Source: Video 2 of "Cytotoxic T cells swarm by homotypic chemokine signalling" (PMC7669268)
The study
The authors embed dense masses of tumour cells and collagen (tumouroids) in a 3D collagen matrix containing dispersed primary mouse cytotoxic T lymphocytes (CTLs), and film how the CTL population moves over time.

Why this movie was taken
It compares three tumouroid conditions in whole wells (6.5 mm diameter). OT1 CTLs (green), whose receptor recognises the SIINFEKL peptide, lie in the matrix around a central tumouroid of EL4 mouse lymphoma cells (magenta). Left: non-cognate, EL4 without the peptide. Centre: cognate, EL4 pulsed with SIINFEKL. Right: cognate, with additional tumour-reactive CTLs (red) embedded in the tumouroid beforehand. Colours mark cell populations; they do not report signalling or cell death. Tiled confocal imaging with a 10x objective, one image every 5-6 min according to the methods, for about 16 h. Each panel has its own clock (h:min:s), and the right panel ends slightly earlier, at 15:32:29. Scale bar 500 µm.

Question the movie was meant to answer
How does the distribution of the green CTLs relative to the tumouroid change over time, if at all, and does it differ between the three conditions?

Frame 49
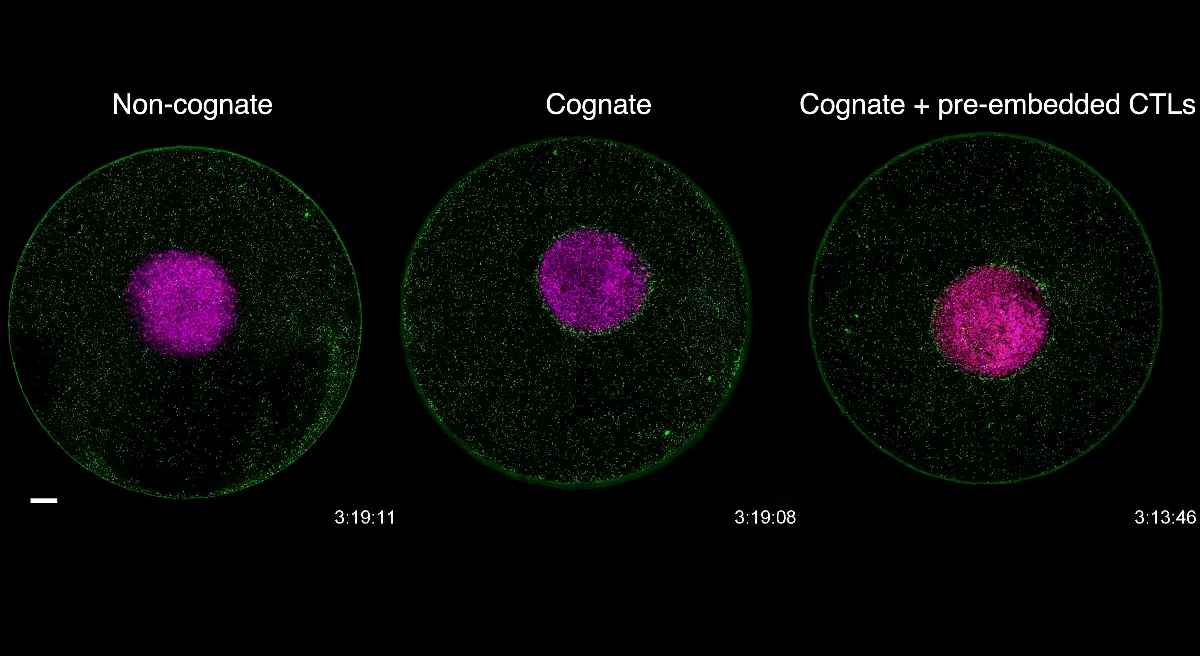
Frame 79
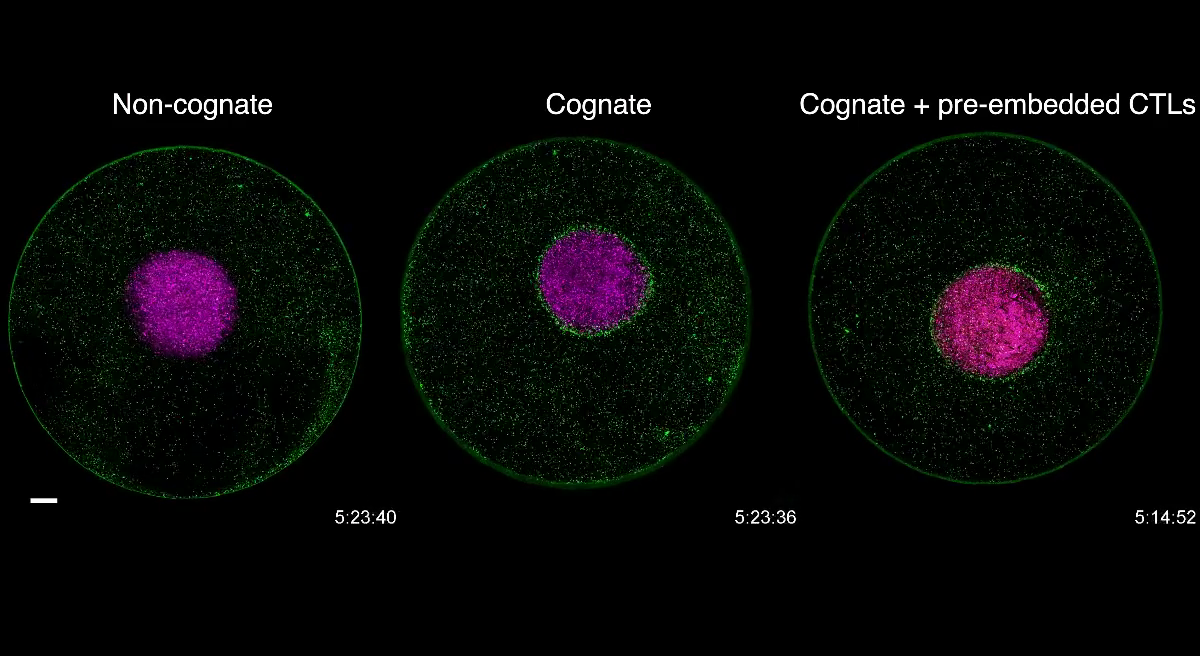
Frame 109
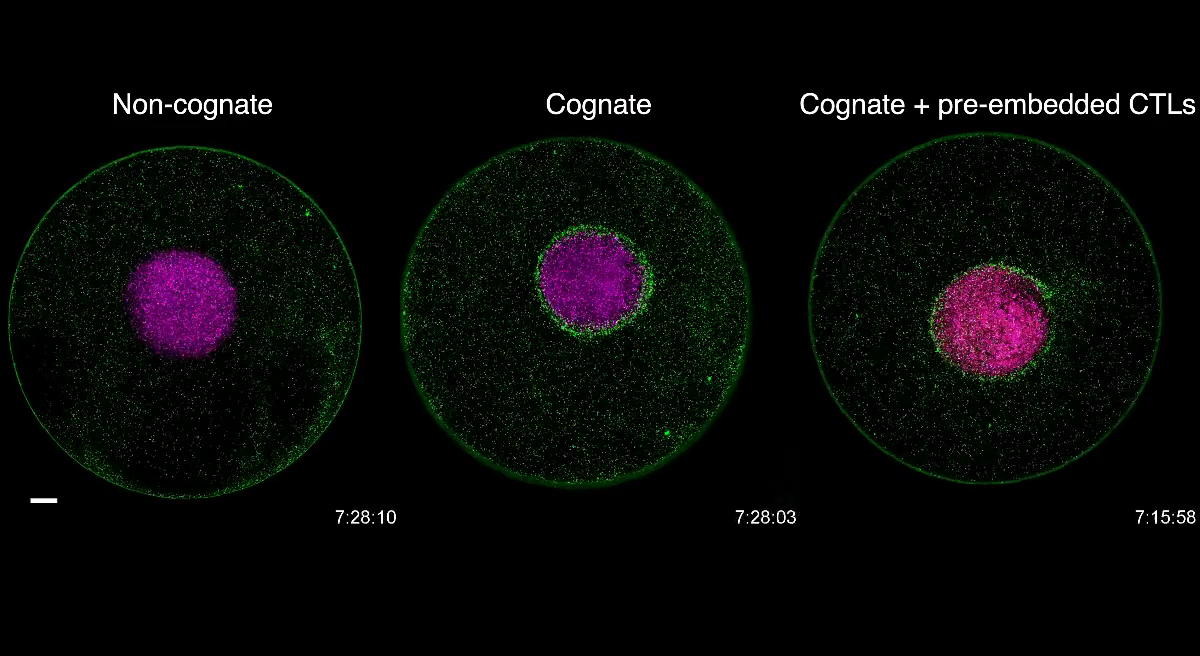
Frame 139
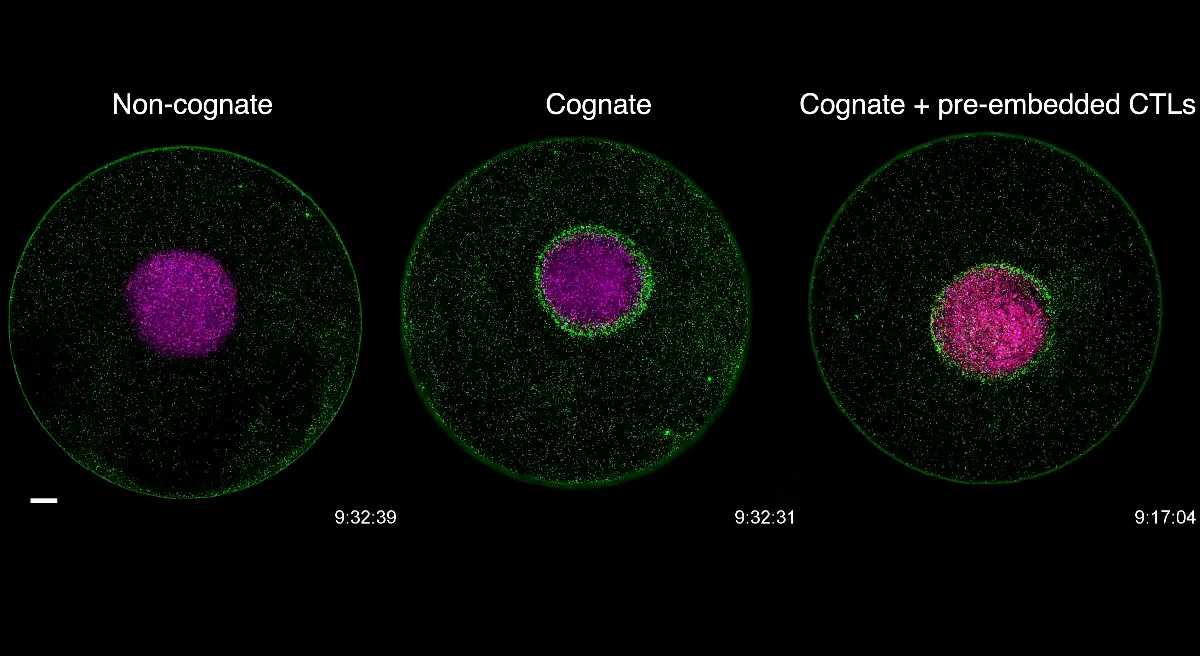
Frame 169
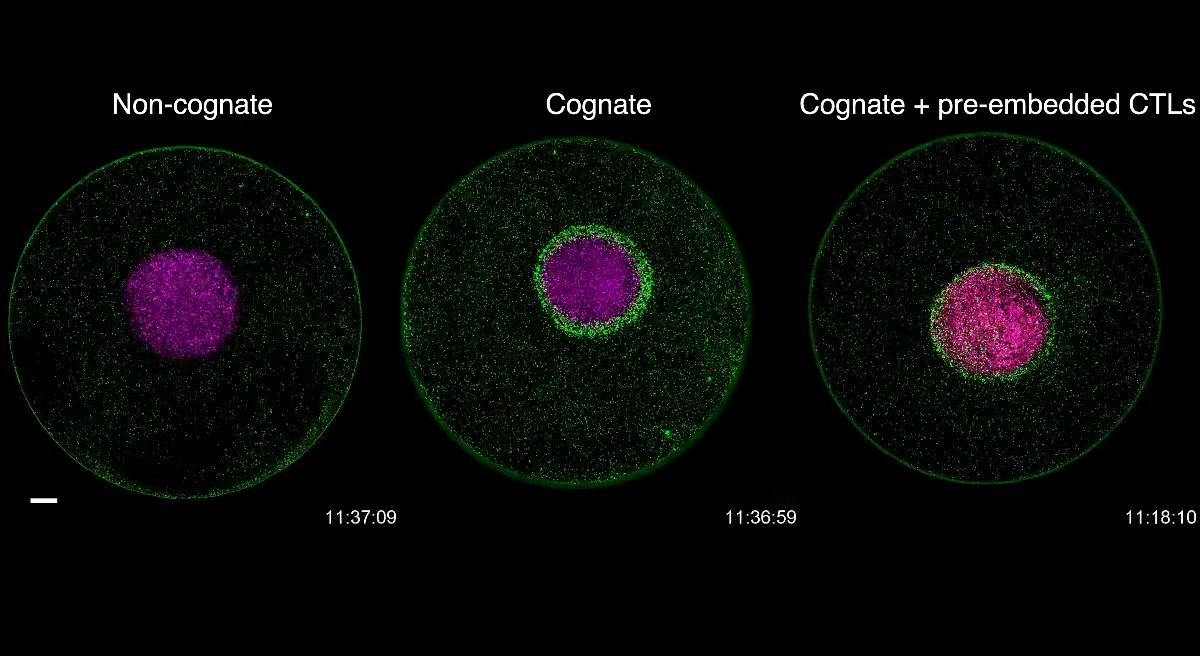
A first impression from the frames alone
The CTL-tumour boundary moves inward at near-constant speed although CTL gain slows. Seen: the collar stays sharply separated from the tumour-dominated core. Its outer border stays near the original tumour edge while the core narrows from about 2 mm to about 1.6 mm. The notes put the inward advance at about 15 µm per hour, even after total CTL gain falls to roughly half its earlier rate. Inference: random spread into a passive mass should slow as depth increases. A steady, sharp boundary fits layer-by-layer removal of targets better, with CTLs held at the first antigen-bearing layer until those cells die. The advance would then be limited by killing or handling time, not by CTL supply. Displacement of tumour cells, masking by dense CTLs or a focus shift could give a similar picture.

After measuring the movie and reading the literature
Killer T cell ring thickens inward, fairly steadily
In one filmed well, killer T cells at the edge of a recognised tumour mass form a ring whose inner side moves in at about 14 µm per hour, but the steady speed depends on how the edge is defined, was not seen in the one longer movie tested, and does not show that killing sets the pace.

The test that would decide the reader's idea, CTLs unable to kill, was not available in any movie opened, and the one other long cognate movie spoke against constant speed.

When cytotoxic T cells recognise a tumour mass they gather at its rim. In the one cognate well here the rim thickens inward: its half-maximum inner edge lies 34 µm inside the starting border at 3.3 h and 206 µm inside at 15.9 h, while the outer edge hardly moves. All 18 sectors move inward. The well without antigen forms no rim. The central sighting is real.

Constant speed holds only partly. The ring average fits a line at 14 µm/h after 4 h of little movement. With a fixed brightness instead, the front decelerates, and only 10 of 18 sectors favour a line. The edge blurs from 70 to about 130 µm. In the 40 h movie of another cognate tumouroid the edge slows and stalls after about a day.

The contrast with slowing CTL gain is weaker than it looked. Total gain halves, but gain inside the tumour border falls by a quarter. Late on, that gain matches a zone of fixed density advancing at the measured speed, though not at 8-12 h. Being nearly an identity, this cannot separate supply from killing.

Raw magenta retreats only 60 µm. Green leaks into magenta through compression; depending on the assumed leak, the corrected retreat is about 130-170 µm and accelerates. Loss is likely, but death, displacement and dye loss are not separated.

Other experiments point both ways. On antigen-coated beads, which cannot be killed, CTLs form a thin line, and without antigen CTLs go deeper into chemokine-secreting masses; both fit arrest plus lysis. Yet around activated T cells with no tumour targets the collar also spreads inward, the well with extra killers inside has a slower collar edge, and wild-type CTLs shrink tumouroids by only about 4% in 60 h.

The source paper plots the wedge (Fig. 1E), says tumour cells give way through lysis, says CTLs stop at a cognate edge, and imposes a 9 µm/h inward movement in its simulation. What I did not find there is a measured law or its cause. The finding is largely in the source; the killing-limited reading is undecided and, on balance, not favoured. Killing-deficient OT1 cells at matched density, in z-stacks, would decide it.

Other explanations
(1) Strict killing- or handling-limited layer-by-layer front (the reader's inference), about 17%. For: half-maximum front linear; collar amount at 5-7 h does not predict later sector speed (rho -0.12, p 0.65); thin line on cognate beads. Against: corrected magenta retreat accelerates; Video 1 stalls; the pre-embedded well, with more killers inside, has a slower collar edge; the paper's WT tumouroids lose only about 0.02 log10 of volume (about 4%) in 60 h, read from the plot, though that may be the whole segmented mass. The sector null is weak: 18 sectors of one well.
(2) Supply/packing filling with killing not limiting, about 20%. For: late inner gain matches front speed x density; inward spread without tumour targets in Video 8. Against: the match is close to an accounting identity and fails by about a third at 8-12 h; sector speed does not correlate with local CTL supply (rho 0.14-0.34, all p>0.16); the bead line does not visibly thicken, with fewer CTLs.
(3) Threshold, focus, bleaching or display effect: about 8% for the motion, substantial for the claimed linearity. The law changes with definition, and far-field green rises from 10 to 17 then falls to 14. Against: the collar is ring-shaped, antigen-dependent and fixed on its outside.
(4) Displacement or compression of tumour cells rather than loss: not excluded by any measurement here, about 5% as the main cause.

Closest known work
PMC7669268 (opened; the source, and the only paper I could open): same wedge, arrest at a cognate edge, space yielded by lysis, constant inward speed imposed in the model. Left as new: a measured speed for one well, and that its law depends on the edge definition.
PMC2118741 (Boissonnas 2007, in vivo imaging of CTL infiltration and elimination of a solid tumour): tried, not in the open collection; a lead for antigen-dependent arrest from memory, unverified.
PMC9166723 (not opened; abstract opening): T-cell cooperation in killing spheroids on a chip; killing outcome, no front law seen.
PMC8416057 (not opened; abstract opening): CTL killing and motility reduced in dense collagen; no advancing front.
Five searches were made; none returned a constant-speed CTL front, which is weak evidence of absence.

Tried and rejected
Five front definitions with linear, square-root, power and quadratic fits: no single law. Sector speed against local CTL supply: no significant correlation. Depth at 7 h versus later sector speed: rho -0.61, p 0.007 - deeper sectors later go slower, which is against constant speed unless it is regression to the mean from noisy depths; not resolved. Saturation: 0.1% of collar pixels at or above 250 at the end, so clipping does not make the plateau. Core narrowing as direct tumour loss: rejected, since bleed correction changes the retreat from 60 to about 130-170 µm. Flux balance as a test of the limiting step: rejected as near-circular. Simulated wedge as independent support: rejected, its speed is imposed.

